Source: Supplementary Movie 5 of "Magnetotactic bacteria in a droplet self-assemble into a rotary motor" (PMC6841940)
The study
The authors enclose swimming magnetotactic bacteria (Magnetospirillum gryphiswaldense MSR-1, which carry internal magnets) in water droplets suspended in hexadecane oil, apply a constant horizontal magnetic field, and study motion inside and outside the droplets at different cell densities, field strengths and droplet sizes. About half the bacteria swim persistently towards magnetic north and half towards south.

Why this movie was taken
Other movies view the equatorial plane; this one is focused on a parallel plane above the equator of the same droplet as Supplementary Movie 4 (radius 55 µm). The suspension is dense (about 10^17 bacteria per cubic metre), so individual bacteria are not resolved. Single panel, ×40 phase contrast, no fluorescence, average image subtracted. The red arrow marked B gives the field direction (up in the image); the field strength is not stated for this movie. For flow visualisation the oil outside contains melamine resin beads about 1 µm wide. 25 frames per second, printed clock 0 to 13.96 s. Scale bar 20 µm.

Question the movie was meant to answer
With the field on, how, if at all, do the bacterial suspension and the surrounding oil move in a plane above the equator?

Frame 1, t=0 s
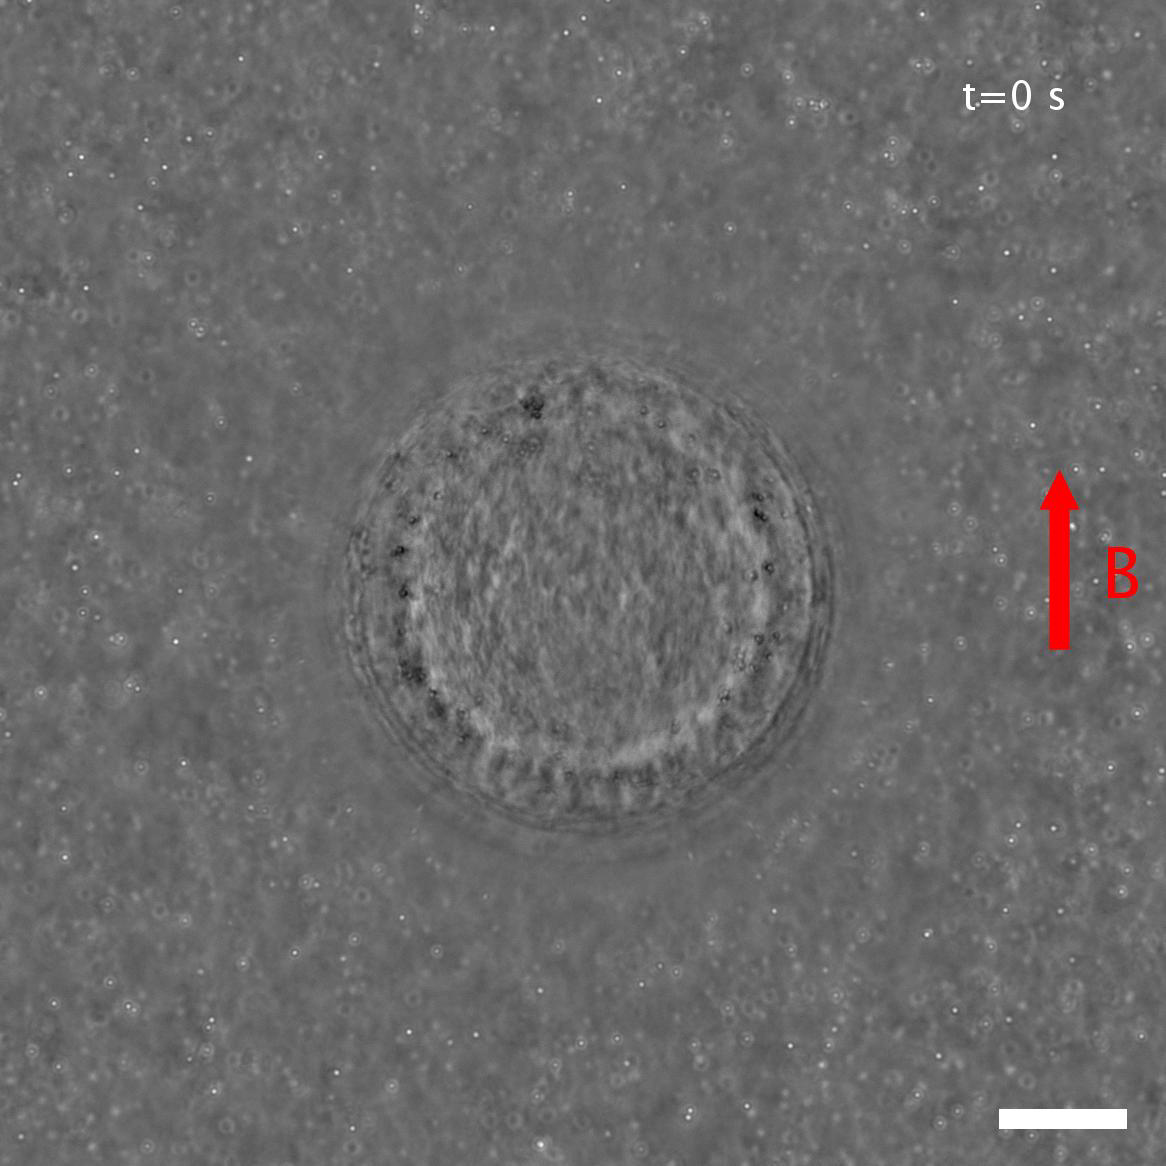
The droplet confines a dense suspension of *Magnetospirillum gryphiswaldense*, spiral cells that each carry a chain of magnetite crystals (magnetosomes) and swim with rotating flagella. The chain acts as a compass needle: the field turns the cell body into line but barely pulls it along, so the flagella supply the propulsion. Because some cells persistently swim north and others south, both ends of the droplet should collect swimmers pressing against the water-oil interface. The experiment asks whether these swimmers, hydrodynamically coupled and held in line by magnetic torque, organise into a collective flow, and whether the interface passes that motion to the oil, where the beads would report it.

The focal plane cuts the droplet above its equator, and the section is accordingly narrower than the full 110 µm diameter. Inside, the suspension has a fine grain drawn out roughly along the field, consistent with cells already aligned, though single bacteria are unresolved. Short striations roughly parallel to the field line the southern edge and may be crowded cells near the wall. Dark specks around the periphery are probably beads or cell clumps at or near the interface, and could serve as tracers. The oil beads are scattered without obvious order. A single frame cannot show whether anything is flowing.

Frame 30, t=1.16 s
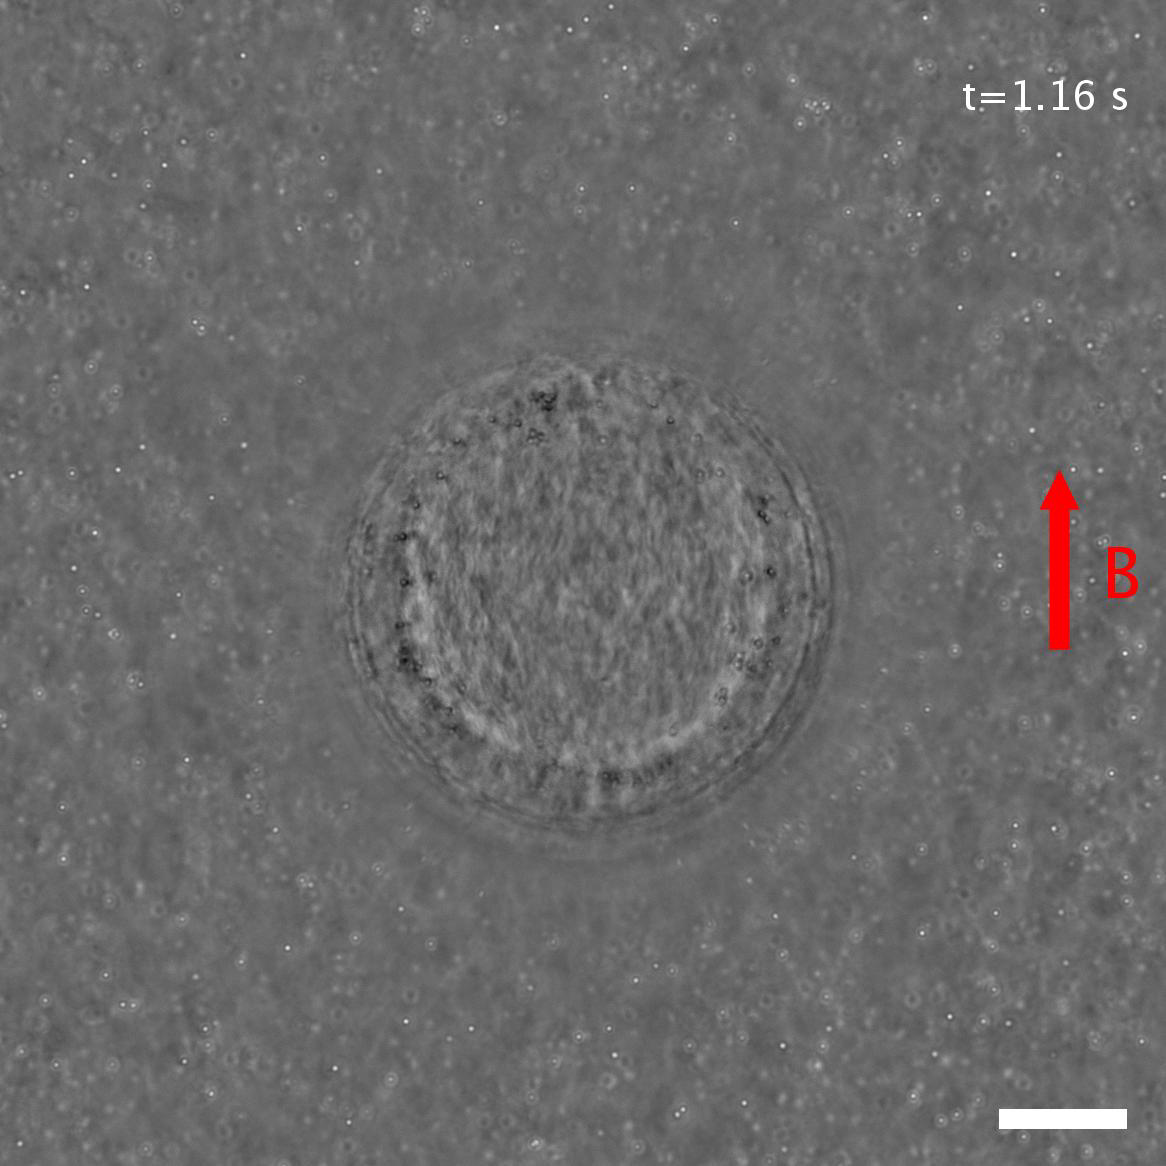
The suspension and the oil are now visibly moving, and at the rim they circulate the same way, clockwise in this view. Specks on the western rim move north about 2 µm in 1.16 s, the dark clump near the northern end slides east, and those on the eastern side creep south more slowly. Just outside, oil beads drift east beyond the northern pole and west or north-west south of the droplet, while distant beads hardly move. That pattern argues against stage drift or an oil current and suggests the interface drags the oil with it.

The core takes part: although each streak of grain fades within about 0.1 s, the pattern as a whole drifts clockwise at roughly 0.08 radians per second, with a northward motion of just over 1 µm/s added. The bacteria themselves are therefore being carried round, not only the boundary.

Free swimmers exert no net torque on fluid, so sustained rotation of the oil probably needs an external one, and the field is the plausible source. If something, perhaps contact with the curved wall, holds cells tilted off north-south, the field twists their magnetosome chains back and the cells pass that torque to the water. No tilt is evident in the grain, which stays mostly field-aligned.

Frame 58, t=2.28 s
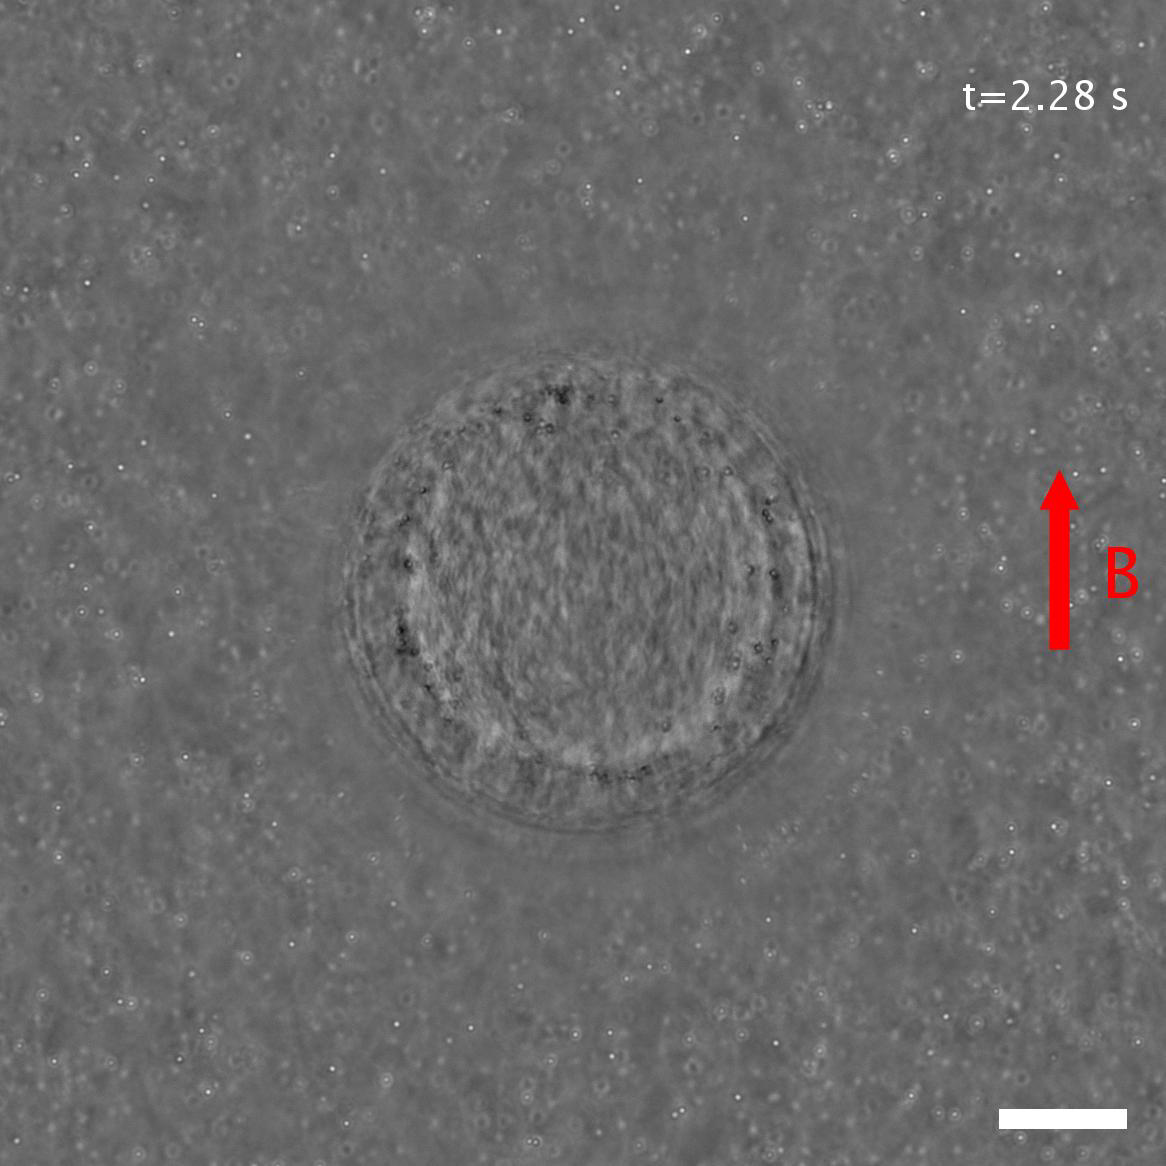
The bacterial suspension keeps driving the same clockwise circulation, and the steady motion points to a sustained collective flow rather than a chance swirl. Specks on the western rim advance another 2–3 µm north in 1.12 s, about 2 µm/s, the dark clump near the northern pole slides about as far east, and those at the southern edge creep west. Neighbouring specks roughly keep their spacing, as if carried together at or near the interface, while the droplet outline stays put. The oil still follows, with some beads well beyond the northern end drifting east by over 1 µm and several to the south going west.

The eastern specks barely move, and one even edges north, so the rotation is not a uniform solid-body turn about the droplet's centre. The core behaves the same way: its grain turns clockwise at about 0.1 radians per second but also drifts north at about 1.5 µm/s, so western bacteria are carried north while those on the eastern flank almost stand still. The motion added in core and rim alike makes differing speck depths a poor full explanation. The grain itself stays field-aligned and each streak is short-lived, which fits active swimming under magnetic torque.

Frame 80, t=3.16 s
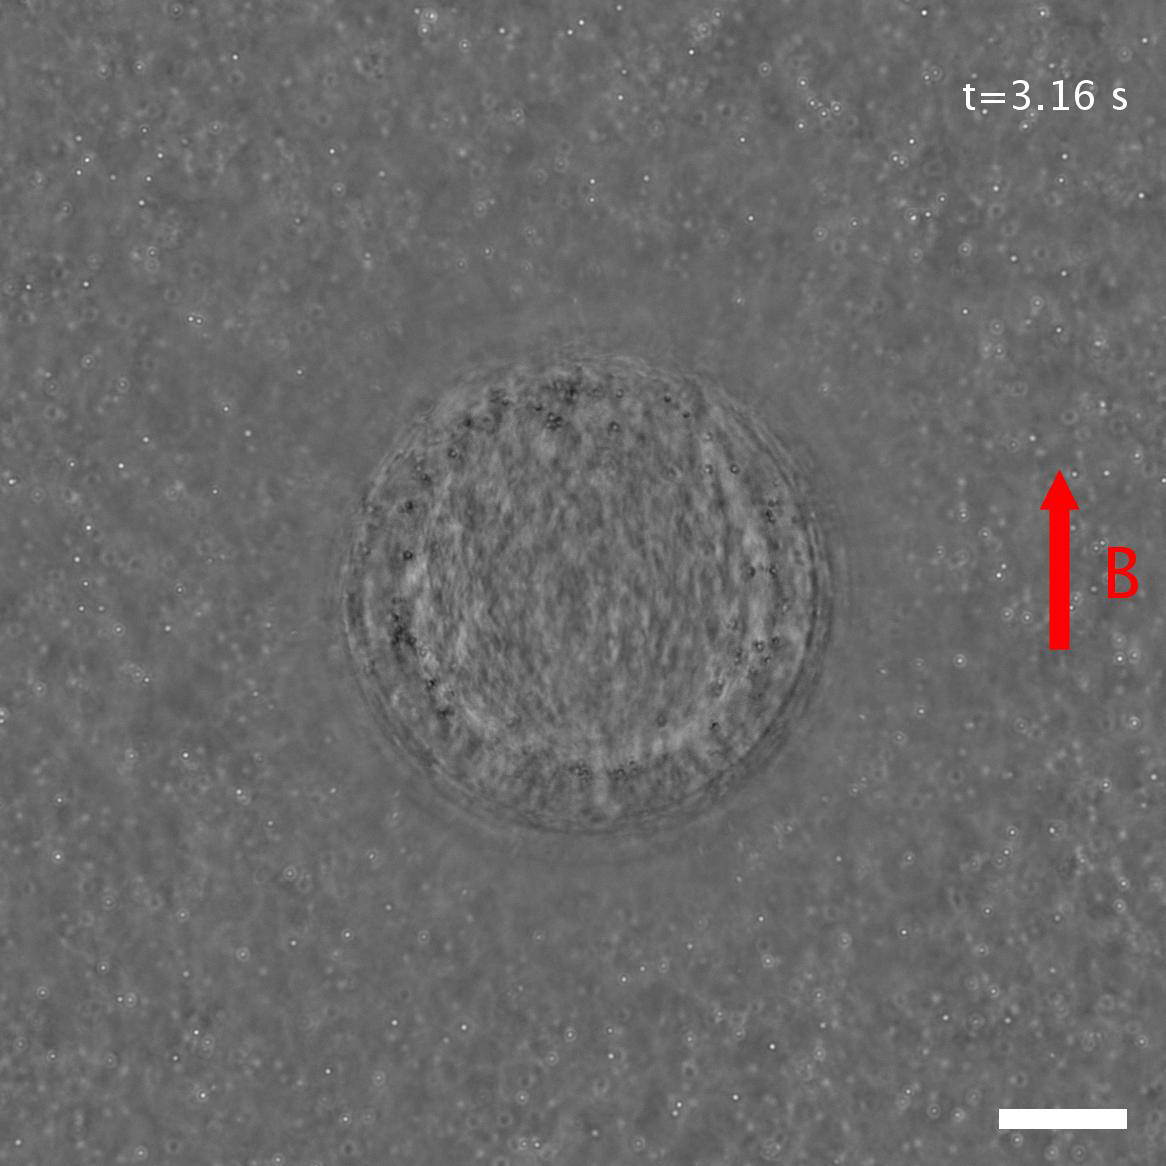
The suspension keeps driving the clockwise rotation without pause, and the oil now shows it on both flanks. Western rim specks climb about 1.5 µm north in 0.88 s, still nearly 2 µm/s, while those near the northern end move east and those at the southern edge move west. Several oil beads west of the droplet shift north by up to about 1 µm, and some to the east shift a similar distance south. Flow around several sides strengthens the case that the interface drags the oil round with it, powered by swimming and probably by magnetic torque on tilted cells.

Eastern specks remain almost stationary, but those at the northern and southern ends also gain some northward motion. This favours a slow northward drift added to the rotation, reinforcing it in the west and cancelling it in the east. The core's grain supports that: it turns clockwise at about 0.1 radians per second while drifting north at about 2 µm/s. An imbalance between north- and south-swimmers in this plane could cause the drift, though this is a guess. The grain remains field-aligned throughout, so the cells keep their heading while being carried round.

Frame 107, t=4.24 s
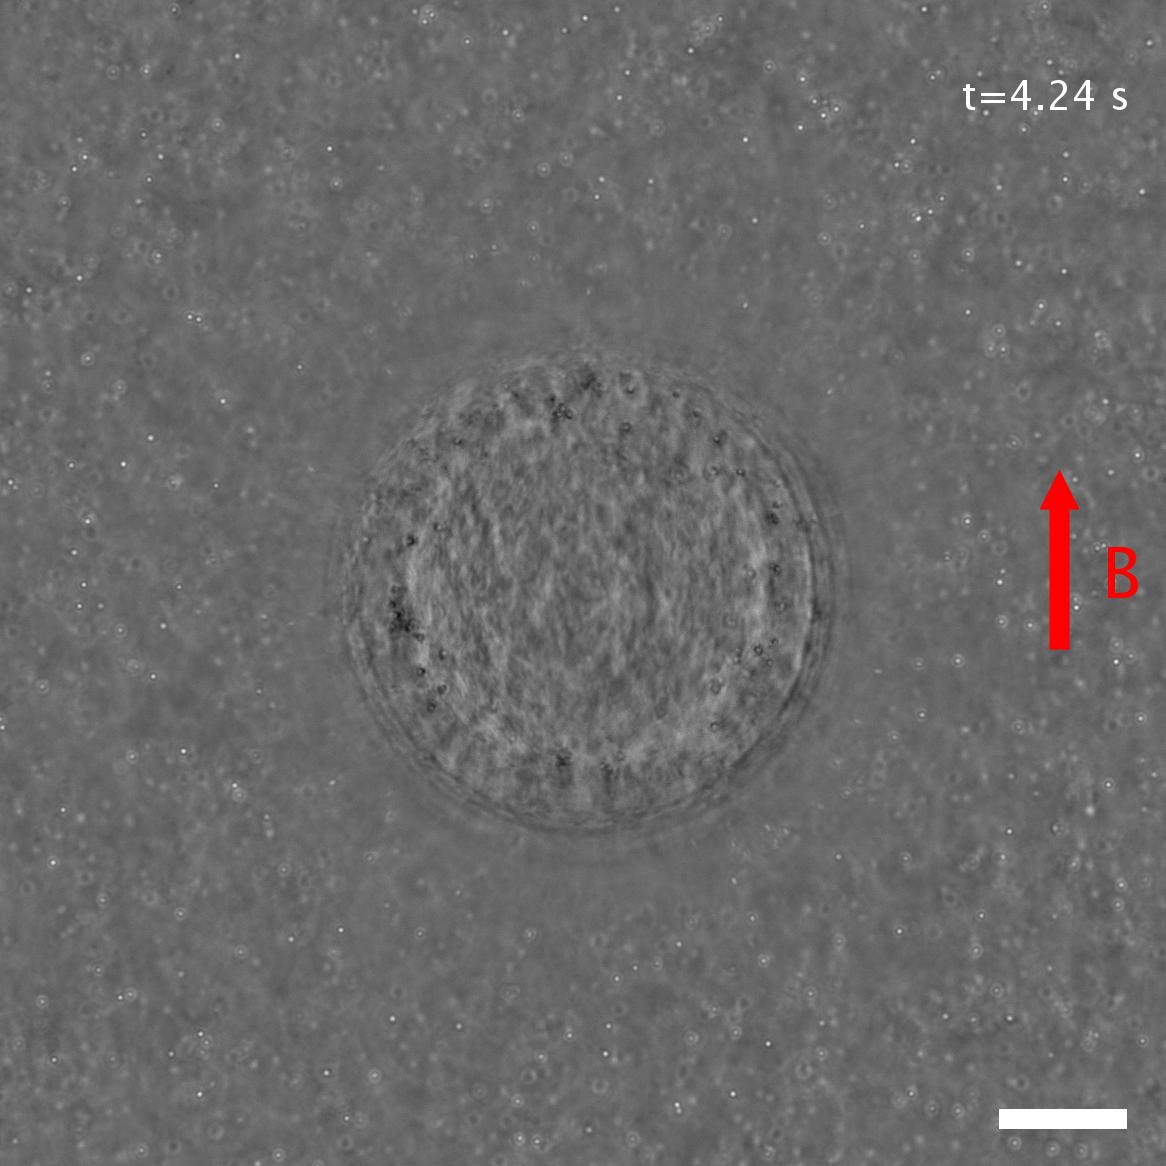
The suspension keeps turning its boundary clockwise without slowing: western rim clusters move north 2.4–2.7 µm in 1.08 s, slightly faster than before, northern specks slide east by almost 2 µm, and southern ones go west by about 1.5–2.5 µm. The western clump keeps its compact form, so it is probably carried by the flow rather than swimming itself. The oil still follows more slowly, with beads shifting by up to about 1 µm: north on the western side, east beyond the northern pole and west to the south.

Specks on the eastern rim again barely move. At the two poles some specks gain more northward motion than their neighbours, but on average both poles move north, and the core's grain drifts north at about 1.4 µm/s as well. A northward component shared by core and rim therefore still fits, with uneven flow near the wall or different speck depths adding scatter. On top of it the core turns clockwise at about 0.11 radians per second, the same sense as the boundary. The grain stays largely field-aligned while this happens, so the cells appear to hold their magnetic heading while the fluid around them circulates.

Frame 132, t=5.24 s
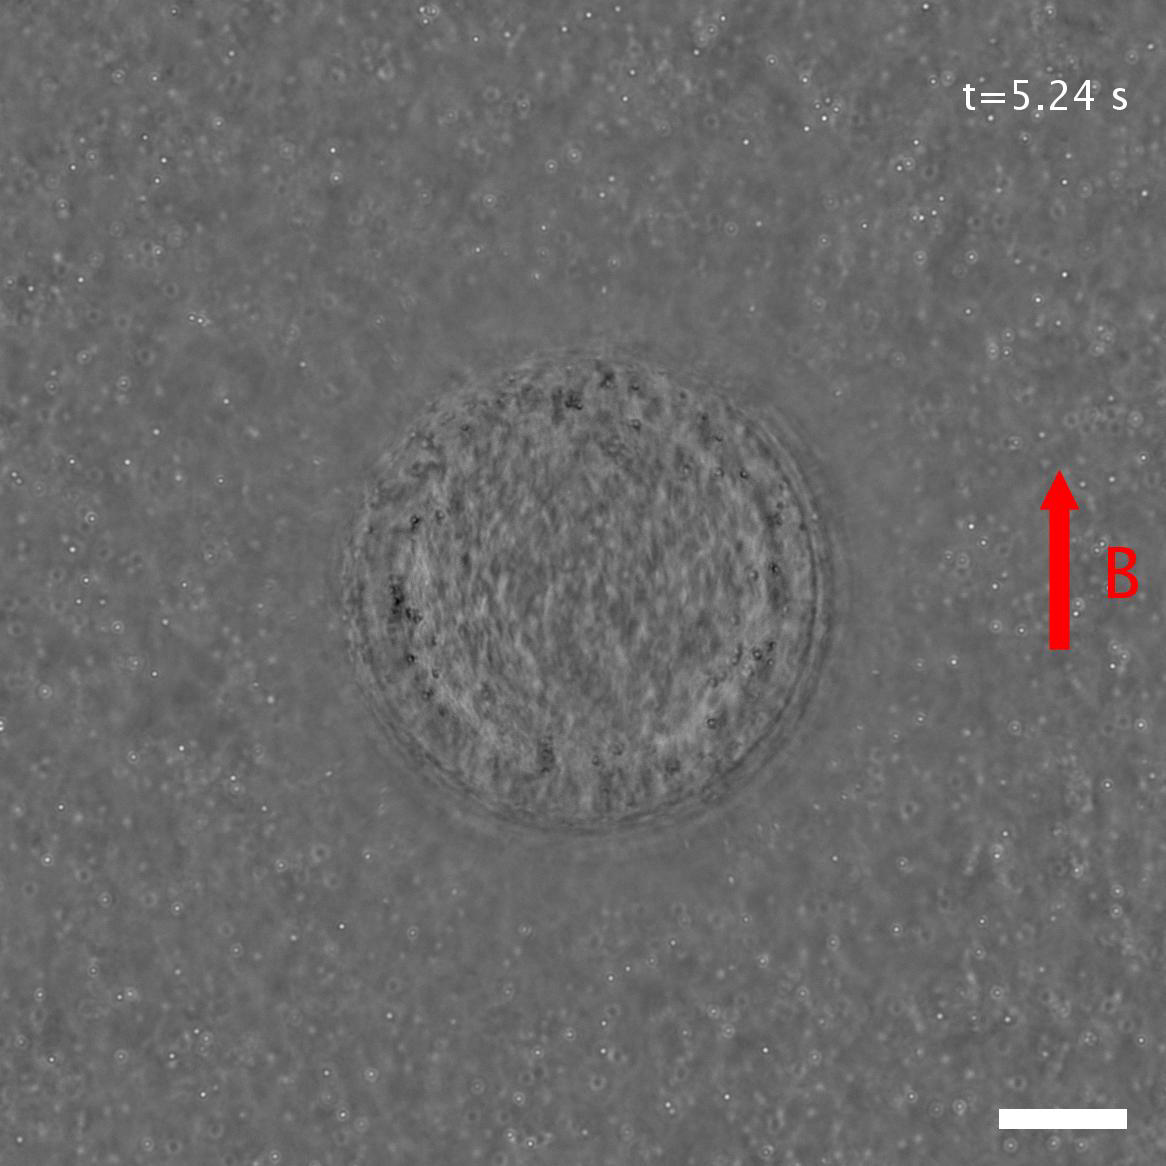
The suspension keeps its boundary circulating clockwise, and the tracers now reveal curved paths along the wall. Southwestern specks go north-west by 2–2.5 µm in 1 s, while a speck north of the western clump climbs about 3 µm and begins to bend east. Specks at the northern end slide 1.5–2.7 µm east and those at the southern end about 2–3 µm west. The eastern side remains slowest, but its southern specks now creep south by nearly 1 µm. In the oil, a bead beyond the northern pole moves just over 1 µm east, and several to the south shift west by roughly half a micron. The core's grain turns with them, clockwise at about 0.1 radians per second.

For the field to drive this flow, something must tilt the cells against the rotation, because magnetic torque on cells tilted by the flow would resist it. Contact with the curved interface is the likely cause: in other work, single MSR-1 cells in round traps follow the curved wall until magnetic and wall torques together turn them off it (PMC9365388). Such a tilt is not resolved here.

